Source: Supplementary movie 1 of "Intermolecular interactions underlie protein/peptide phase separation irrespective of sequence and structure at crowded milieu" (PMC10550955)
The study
The authors take many purified proteins and short peptides of differing sequence and structure, mix them with buffer with or without the crowding polymer PEG-8000, and use microscopy and other methods to test for liquid-liquid phase separation (demixing into protein-rich condensates and a dilute phase) and the properties of any condensates.

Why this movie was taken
It belongs to the tests of the material properties of the condensates. It is a time-lapse of one protein, albumin (Alb), in vitro; there are no cells. The standard mixture was 20 mM sodium phosphate, pH 7.4, with 10% PEG-8000, between slide and coverslip, usually viewed with a 63x oil objective; the exact conditions of this movie are not stated. It is a single grey panel that looks like differential interference contrast (DIC): no fluorescent marker is visible, and the light and dark sides of objects come from the optics. The printed clock runs from 0 s to 49 s, about 1 s per distinct image; some frames are repeats. No scale bar is visible.

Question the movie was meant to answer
How do albumin condensates behave over time, including when they meet one another?

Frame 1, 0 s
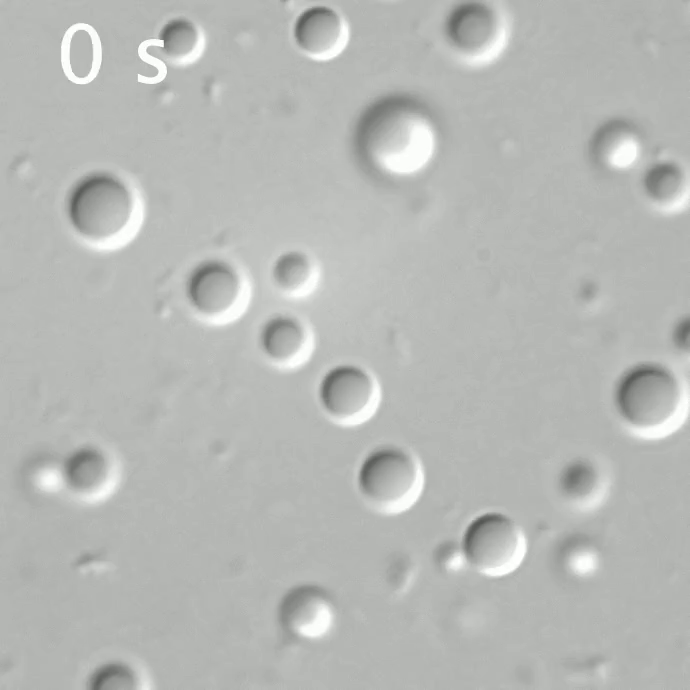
Albumin, a folded, mostly helical and soluble blood protein, has demixed here into protein-rich condensates surrounded by a protein-poor phase, with no cell or partner molecule needed. If this is the standard mixture, PEG-8000 probably drives the demixing: the polymer takes up volume, is largely excluded from around the proteins, and so favours weak albumin-albumin contacts that would otherwise be too sparse to hold a dense phase together. The condensates show up without a label because concentrated protein has a higher refractive index than its surroundings.

Nearly every condensate is smooth and circular, as expected when interfacial tension minimises the surface of a fluid body; clumped precipitate would be irregular. Their varied sizes suggest growth or earlier mergers, and their differing focus places them at several depths, some probably still suspended.

Roundness alone does not prove they are liquid now, since a droplet can form as a liquid and later gel. The test is contact: liquid droplets should join and relax into one larger sphere, whereas gelled ones should stick as a lumpy pair. Several lie close together in a loose row, still separate, and two small ones appear to abut larger neighbours, though they may simply lie at different heights.

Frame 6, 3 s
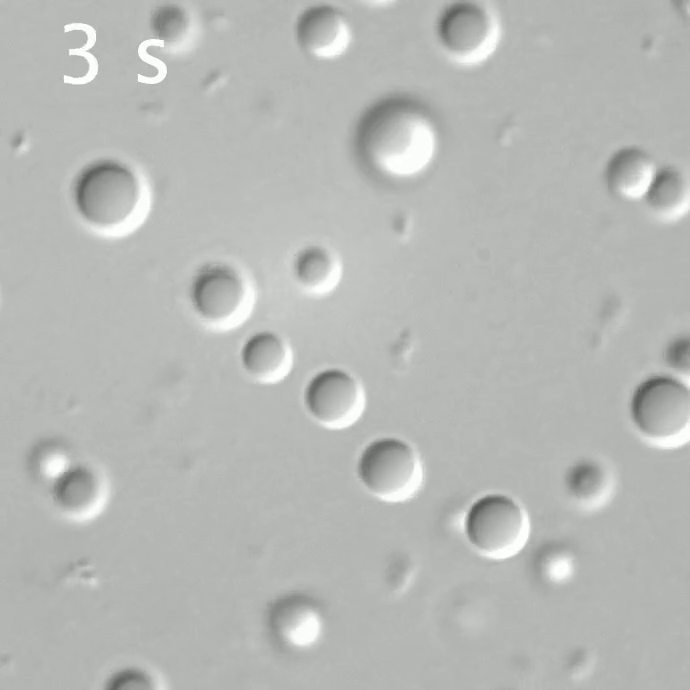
The albumin condensates are mobile in the surrounding phase, and neighbours move in different directions. This points to Brownian motion, in which collisions with solvent and polymer push each droplet independently, more than to one shared flow. They also move in depth: several shift in focus while others do not. One of the largest, above the row, stays put while a similarly sized one to its left drifts, so it is probably held on the glass and not merely slowed by size.

This wandering brings condensates together. Toward the upper right, one has moved down to a neighbour and come closer to its focal plane. The two now appear to touch, but each keeps its own outline, with no visible neck. They may still be separated by a thin film of dilute phase, or by height. The small companion of the droplet at the row's lower end has followed it while blurring, without clearly merging. No fusion is visible, so the material state remains open.

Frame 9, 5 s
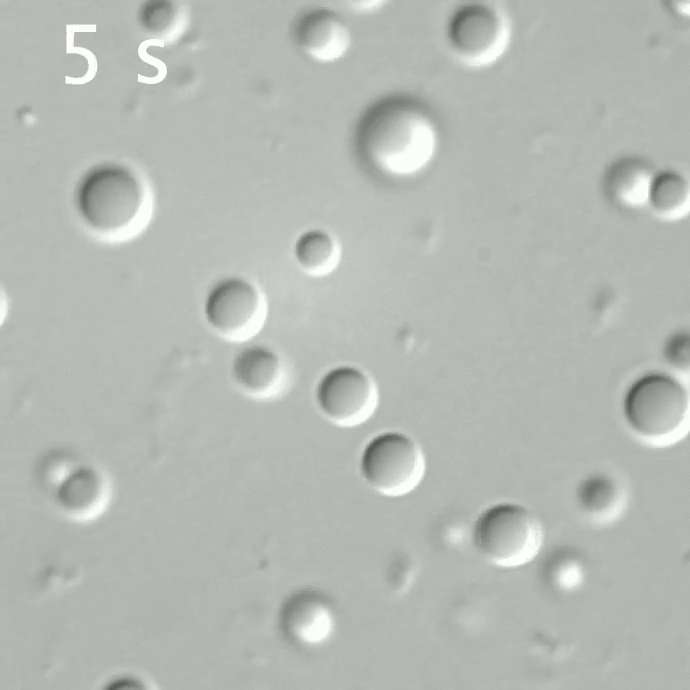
The albumin droplets keep diffusing independently, and encounters at this stage are not enough to merge them. The two uppermost droplets of the row drifted together until their outlines met at 4 s, yet by 5 s a narrow gap has opened and the smaller has blurred as it shifts in depth. Either they passed at different heights, or a film of dilute phase kept them apart. Even liquid droplets must drain that film before their interfaces can join, so a brief miss does not mean they are gelled.

The small companion at the row's lower end is now left behind as its neighbour drifts away, so the two were not firmly attached. The upper-right pair I described as apparently touching now differs more in focus, making overlap at different depths likelier than true contact. Lower in the row, two droplets have drawn closer but remain separate. The large droplet above still holds its place, supporting attachment to the glass.

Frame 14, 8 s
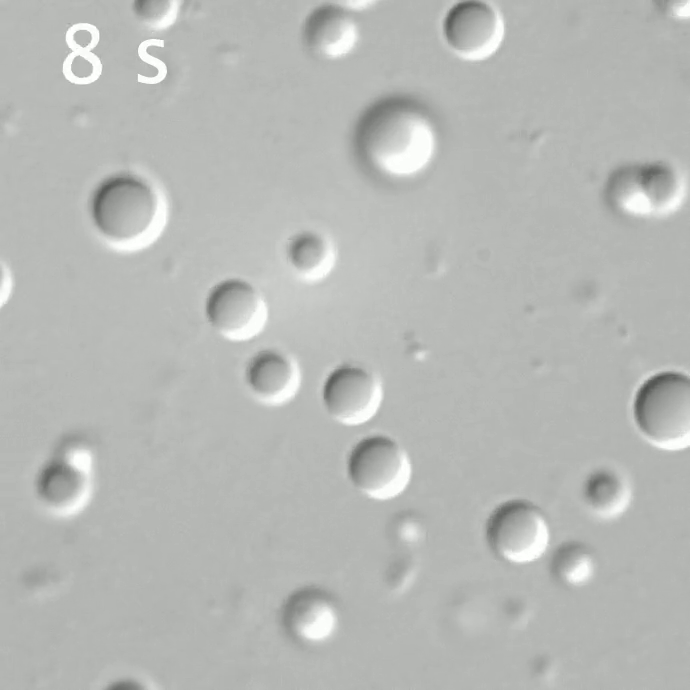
Albumin droplets have probably fused for the first time, at the far right, though the field edge hides part of the event. A small droplet sits at the rim of the large one through 6 s. At 7 s it persists only as a faint outline while the large droplet's rim is doubled, so that exposure probably mixes moments before and after an abrupt change. By 8 s the small droplet is gone, and the large one is smooth, shifted toward where its partner was, and about a twentieth wider, close to what the small droplet's volume would add. Interfacial tension would then have rounded the pair in about a second, as in a fluid. Focus changes alter apparent width by a few percent, so slipping behind the neighbour is less likely but not excluded.

Elsewhere encounters still end without merging. The small companion at the lower left moves along its larger neighbour's upper rim, from one side to the other, and emerges intact, so it probably passed at another height, though sliding around the surface is possible. The upper-right pair now overlaps strongly with both outlines visible, which fits different depths better than fusion, but early merging is not excluded. In the row, neighbours come very close by 7 s, then separate again, so nothing lasting holds them together.

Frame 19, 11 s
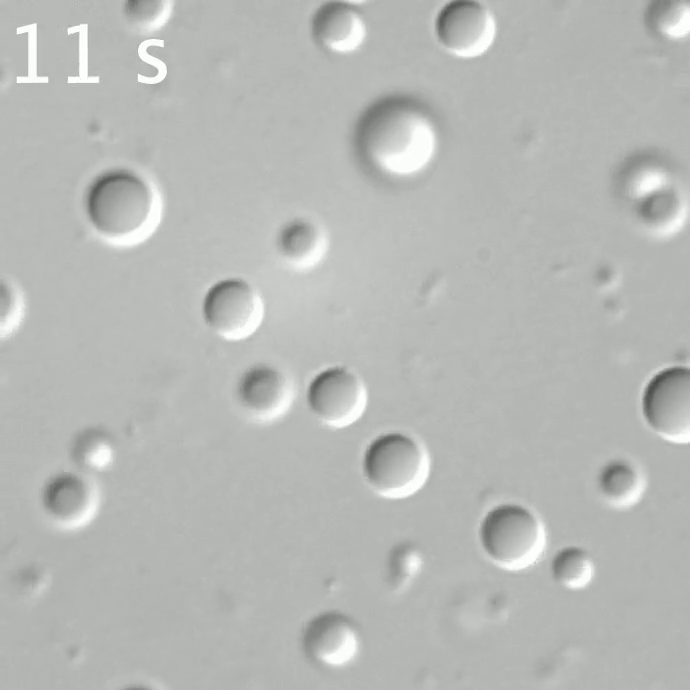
Two albumin droplets at the upper right have passed one over the other without fusing. They slide into almost complete overlap by 10 s, looking briefly like one blurred body, then reappear at 11 s as two intact, still overlapping droplets in a new arrangement. One is bright-centred and the other dark-centred, which suggests they lie on opposite sides of the focal plane, with dilute phase between them. This settles the pair I had left open. It also shows that a droplet can be masked by lining up with another, yet at the far right no small droplet has come back out by 11 s, so fusion remains the better reading there.

The lower-left companion also pulls clear of its neighbour, confirming that they never bonded. Row neighbours approach and part again, as expected for diffusion without lasting attraction. Below the row, the small droplet that earlier abutted the row's lowest member has wandered off to a faint elongated body that does not move, and the two overlap; whether they touch is unclear. These near misses say little about whether the condensates are fluid, since height differences or an undrained film would also prevent merging.

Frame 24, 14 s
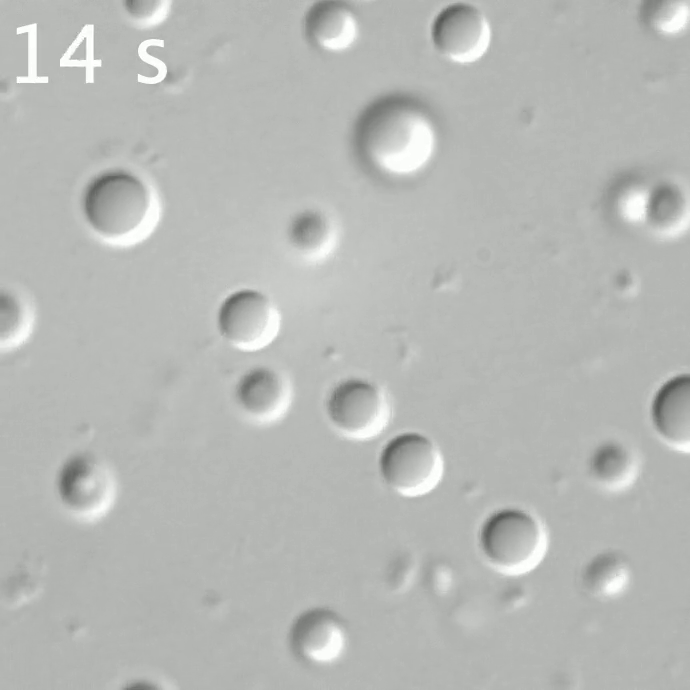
The albumin droplets keep meeting and parting without a new confirmed merger. Below the row, the small droplet and the immobile elongated body that overlapped at 11 s are clearly apart by 13 s, so that contact was at most brief. The upper-right pair overlaps again at 12-13 s, then lies side by side at 14 s with both bodies intact, again supporting passage at different heights.

The lower-left pair, which had pulled clear, has come back together: by 13 s the smaller droplet lies within the outline of the larger, and at 14 s it persists as a bright spot inside it. Two fused volumes of one liquid should lose that internal boundary, so stacking is likelier, though the next separation or its absence must decide. Such returns need no attraction, because diffusing neighbours often meet again. On the other side of the row's lowest droplet, a different small droplet drifts away and defocuses, while the large droplet above the row remains fixed.

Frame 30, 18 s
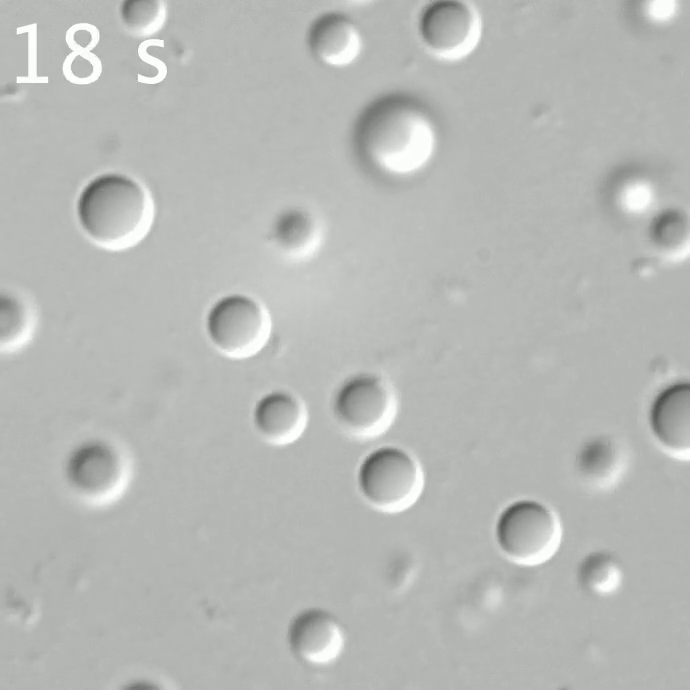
Two albumin droplets at the lower left have probably fused, a second sign, after the far right, that the condensates are liquid. The smaller one, still a bright spot inside its neighbour at 14 s, is gone by 15 s. A single smooth, round droplet remains, and no companion has come out by 18 s although the surroundings are clear. The survivor is about a tenth wider than the larger parent was at 11-12 s, close to what adding the companion's volume predicts, though changing focus makes that measure approximate. I had favoured stacking, but this now fits coalescence better: once the dilute film between them ruptures, interfacial tension pulls the small volume into the larger within about a second, faster than this sampling can resolve. No neck was caught, and a companion hidden directly in line with it is not fully excluded.

Contact elsewhere is still not enough. Two row droplets meet edge to edge at 15-16 s, then part by 17 s, both round, so they neither merged nor stuck. The upper-right pair has also separated intact.

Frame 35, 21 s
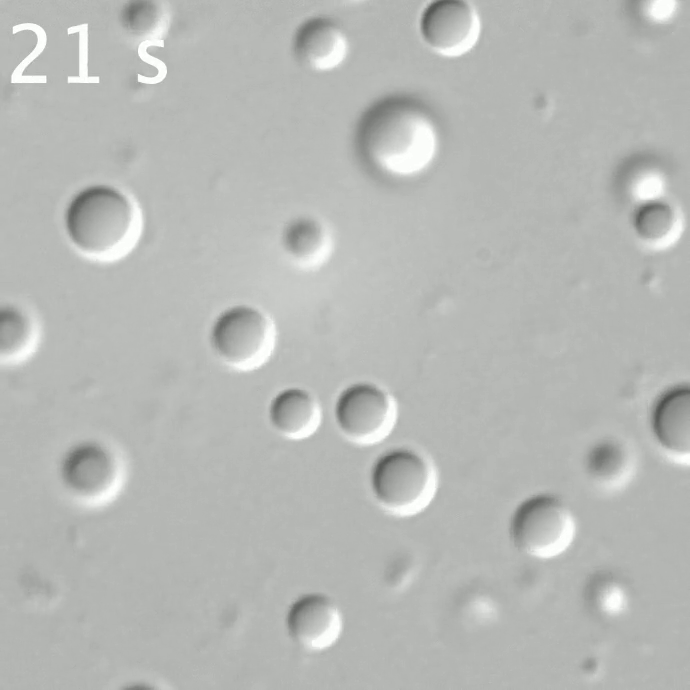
The lower-left albumin droplet remains a single, smooth, round body through 21 s with no companion emerging, three more seconds of support for fusion. A droplet merely stacked above or below it would have had more time to wander out of line, as other overlapping pairs did, though the merging itself was never seen.

Diffusion is also setting up a cleaner test. The middle droplet of the row sharpens as it moves toward the focal plane of its two neighbours, and the smaller neighbour roughly halves its gap to it. All three now lie at similar depth, so contact among them would be real. They keep clear gaps and circular outlines, with no sign of a bridge or lasting attraction.

At the upper right, the dark-centred droplet comes into focus and reaches the edge of its bright-centred partner, which stays defocused, so they are probably again at different heights. The large droplet above the row is still immobile.

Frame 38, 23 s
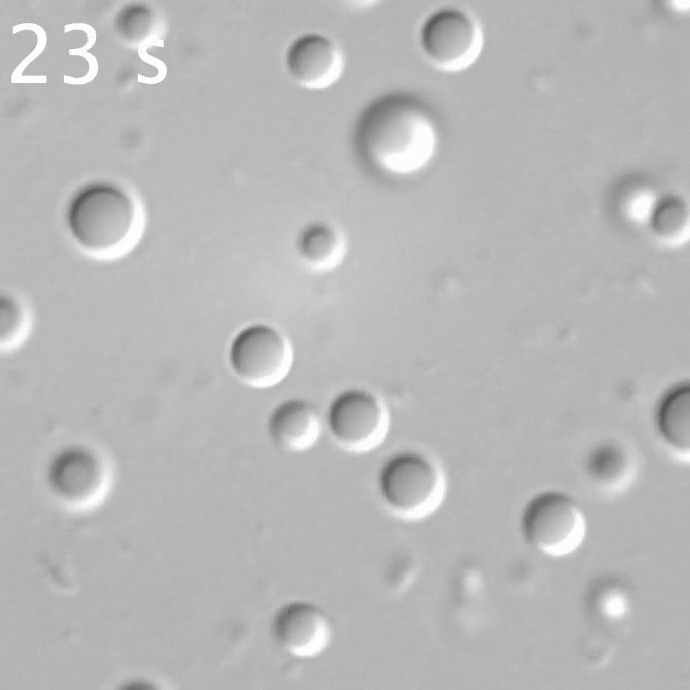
The row's albumin droplets are still diffusing independently, and the test I was waiting for has become less clean. The small droplet and the middle one close about half of their remaining gap by 23 s, while the uppermost droplet moves down toward the small one. The small droplet blurs and turns bright-centred from 22 s, however, so it is leaving the others' focal plane, and overlap might now mean passing rather than contact. The middle droplet meanwhile moves away from its lower neighbour. Opposite changes in adjacent gaps argue against a shared attraction drawing the row together.

At the upper right, the in-focus droplet shifts from below its defocused partner to beside it. Both stay intact, which again fits different heights, although sliding around the surface cannot be excluded.

The lower-left droplet drifts on as one round body with no companion emerging, so the inferred fusion still stands. The large droplet above the row has not moved.

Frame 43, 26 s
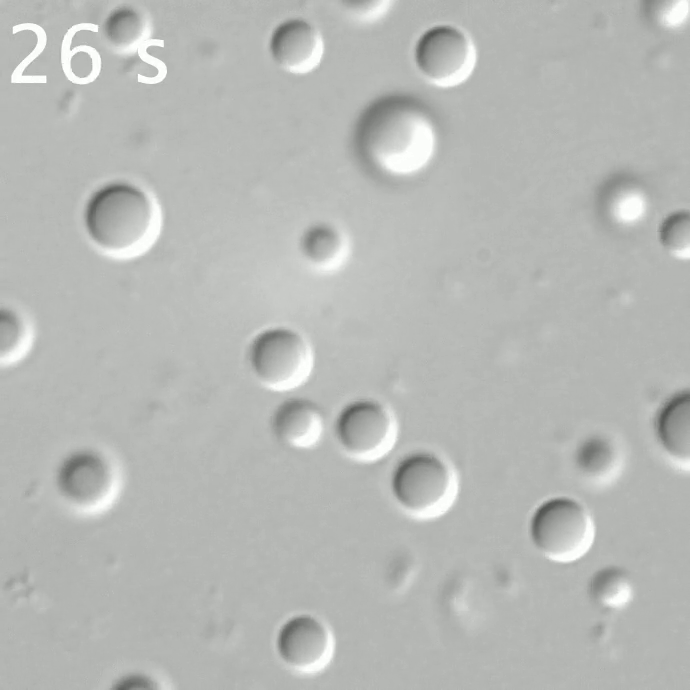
The row's albumin droplets met no partner this time: diffusion undid the approach I was following. The gap between the small and middle droplets reopens by 24 s and is still open at 26 s. The small droplet instead comes nearer to the uppermost one, while the middle and lower droplets part at 24 s and then draw closer than before. This swapping of neighbours again favours random motion over lasting attraction. The small droplet looks stretched at 25 s but is round at 26 s, probably because it moved during exposure, so this is not evidence of soft deformation.

At the upper right, the two overlapping droplets separate intact, leaving dilute phase between them, so they neither fused nor stuck. Near the lower right, a small droplet rises or sinks into focus and approaches a larger one at 25 s, then backs off.

The lower-left droplet stays single and round, so its inferred fusion, with the one at the far right, remains the main hint of fluidity. The large droplet above the row remains fixed.

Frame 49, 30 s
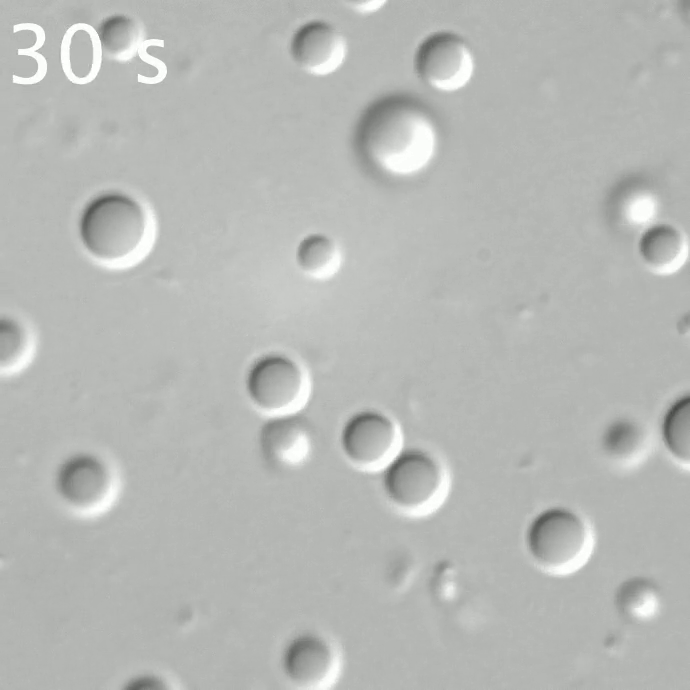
Two similarly sized albumin droplets in the row, the middle and lower ones, now give the cleanest contact test so far. Diffusion closes the gap between them, and at 29 s their edges meet while both are sharply focused, so a large height difference is less likely than in earlier overlaps; the lower one only softens slightly at 30 s. Both keep round outlines, with no visible neck or flattening. If they are liquid, a thin film of dilute phase probably still separates them: it must drain and rupture before interfacial tension can pull them together. About a second of apparent contact is too short to call them gelled; the next seconds should show fusion, sticking or parting.

The uppermost droplet also moves down to the edge of the small one, but the small droplet is defocused and bright-centred, so they probably differ in depth. At the upper right, the former partners approach again, also at different focus. The lower-left droplet remains single and round, leaving the earlier inferred fusion unchallenged.

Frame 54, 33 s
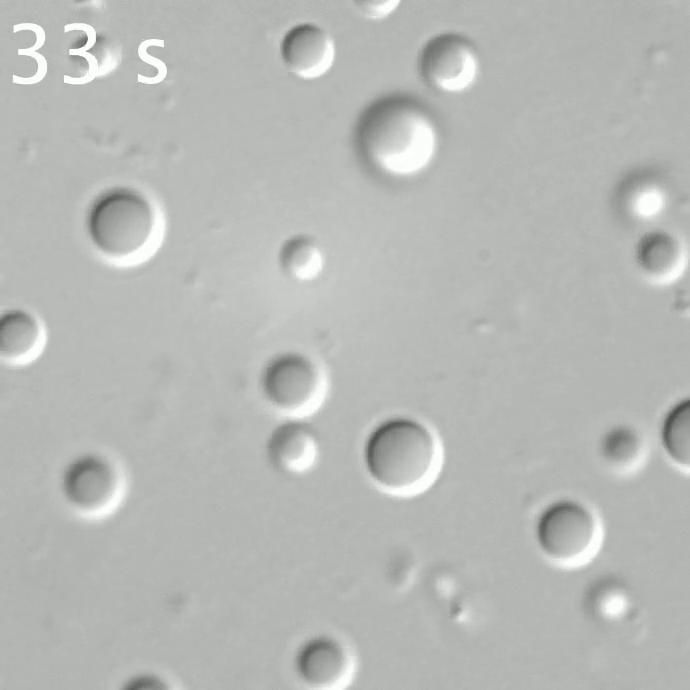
The albumin condensates are liquid: the middle and lower droplets of the row have coalesced. They stay edge to edge, in nearly the same focus and each still round, until 32 s. By 33 s one smooth, circular droplet lies between their former positions. It is about a fifth to a third wider than either parent, matching what adding their two volumes predicts to within a few percent, so neither was simply hidden behind the other.

The timing suggests two steps. During roughly three seconds of apparent contact, a thin film of dilute phase probably drained between them. Once it ruptured, interfacial tension drew the pair into a sphere within about a second, too fast to catch a neck. Albumin molecules must therefore rearrange readily inside the dense phase; a gel would have kept a lumpy outline. This speed also makes the earlier fusions inferred at the far right and lower left more believable.

The uppermost and small droplets remain close but distinct, still differing somewhat in focus, and the upper-right pair is also unmerged.

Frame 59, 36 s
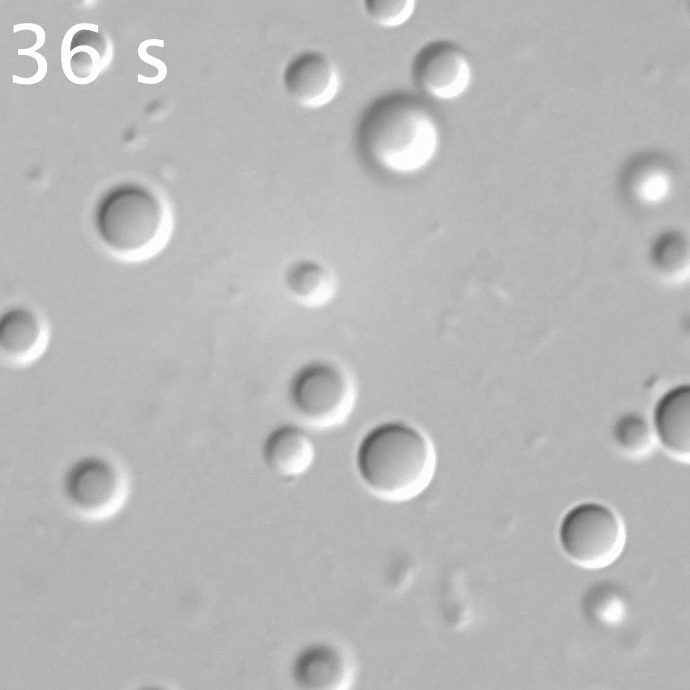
The coalesced albumin droplet keeps the form a liquid should: three seconds on it is still one smooth, sharply focused circle of unchanged width, with no seam, lump or re-emerging partner. Interfacial tension had therefore finished its work by 33 s, and nothing slow is left to relax.

Diffusion is already bringing up new candidates. The uppermost droplet of the old row swings around the small one toward the fused droplet, roughly halving that gap, while staying at the small one's edge. The small droplet has sharpened but the uppermost one has not, so their heights probably still differ. At the far right, a small droplet and its large neighbour have drifted together until their rims meet. A mobile droplet also reaches the rim of the fixed one above the row, though focus makes true contact uncertain. All stay round and separate, consistent with undrained films of dilute phase or with height offsets. The upper-right pair parts again.

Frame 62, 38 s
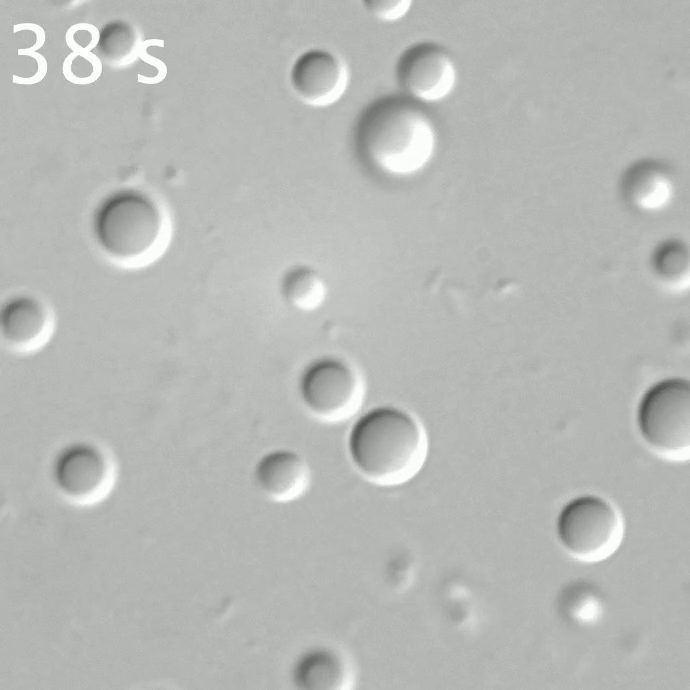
The large albumin droplet at the far right has very probably coalesced with a second small partner, and again the change is abrupt. The two stay rim to rim at 36-37 s, in nearly similar focus and each still round. By 38 s the small one is gone, and the large droplet is a smooth arc that has shifted toward where the small one was. Its visible part fits a circle only about a twentieth wider, as expected, because a droplet about half as wide adds little volume. The field edge still hides part of the large droplet, but this small partner was wholly in view, so this case is stronger than the 7-8 s event there. As in the row, contact again precedes a fast rounding, here by only one to two seconds, which suggests that film drainage takes a variable time and fluid relaxation is quick.

In the old row, the uppermost droplet leaves the small one and reaches the edge of the fused droplet, without a visible neck so far. The mobile droplet at the fixed one's rim slides partway around it, unmerged, so a film or height difference probably still separates them.

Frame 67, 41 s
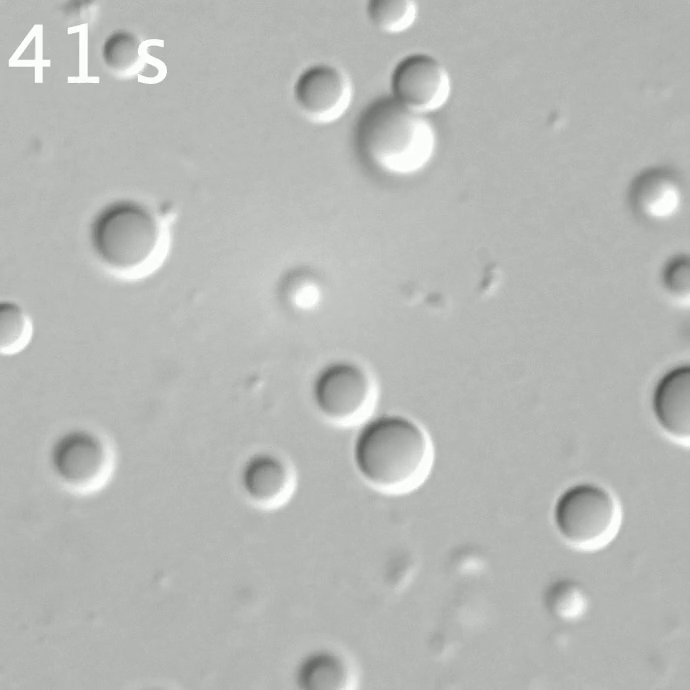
Another candidate pair of albumin droplets has lasted as long in contact as the one that fused at 33 s, yet has not merged. The old row's uppermost droplet stays at the fused droplet's edge from 38 to 41 s, both round with no neck. That persistence fits a film of dilute phase still draining, but the upper droplet keeps a softer halo, so a small height offset may prevent true contact. The row's small droplet wanders away, so proximity alone still does not hold neighbours together.

At the fixed droplet, the mobile one sharpens and its outline now overlaps the larger one's. Both contours remain, so it is probably passing above or below, although early merging is not excluded.

The far-right droplet drifts further out of view, with no small partner re-emerging from its visible side. This modestly supports the fusion inferred at 38 s. A tiny irregular body of unknown composition also reaches the rim of the large droplet at the left.

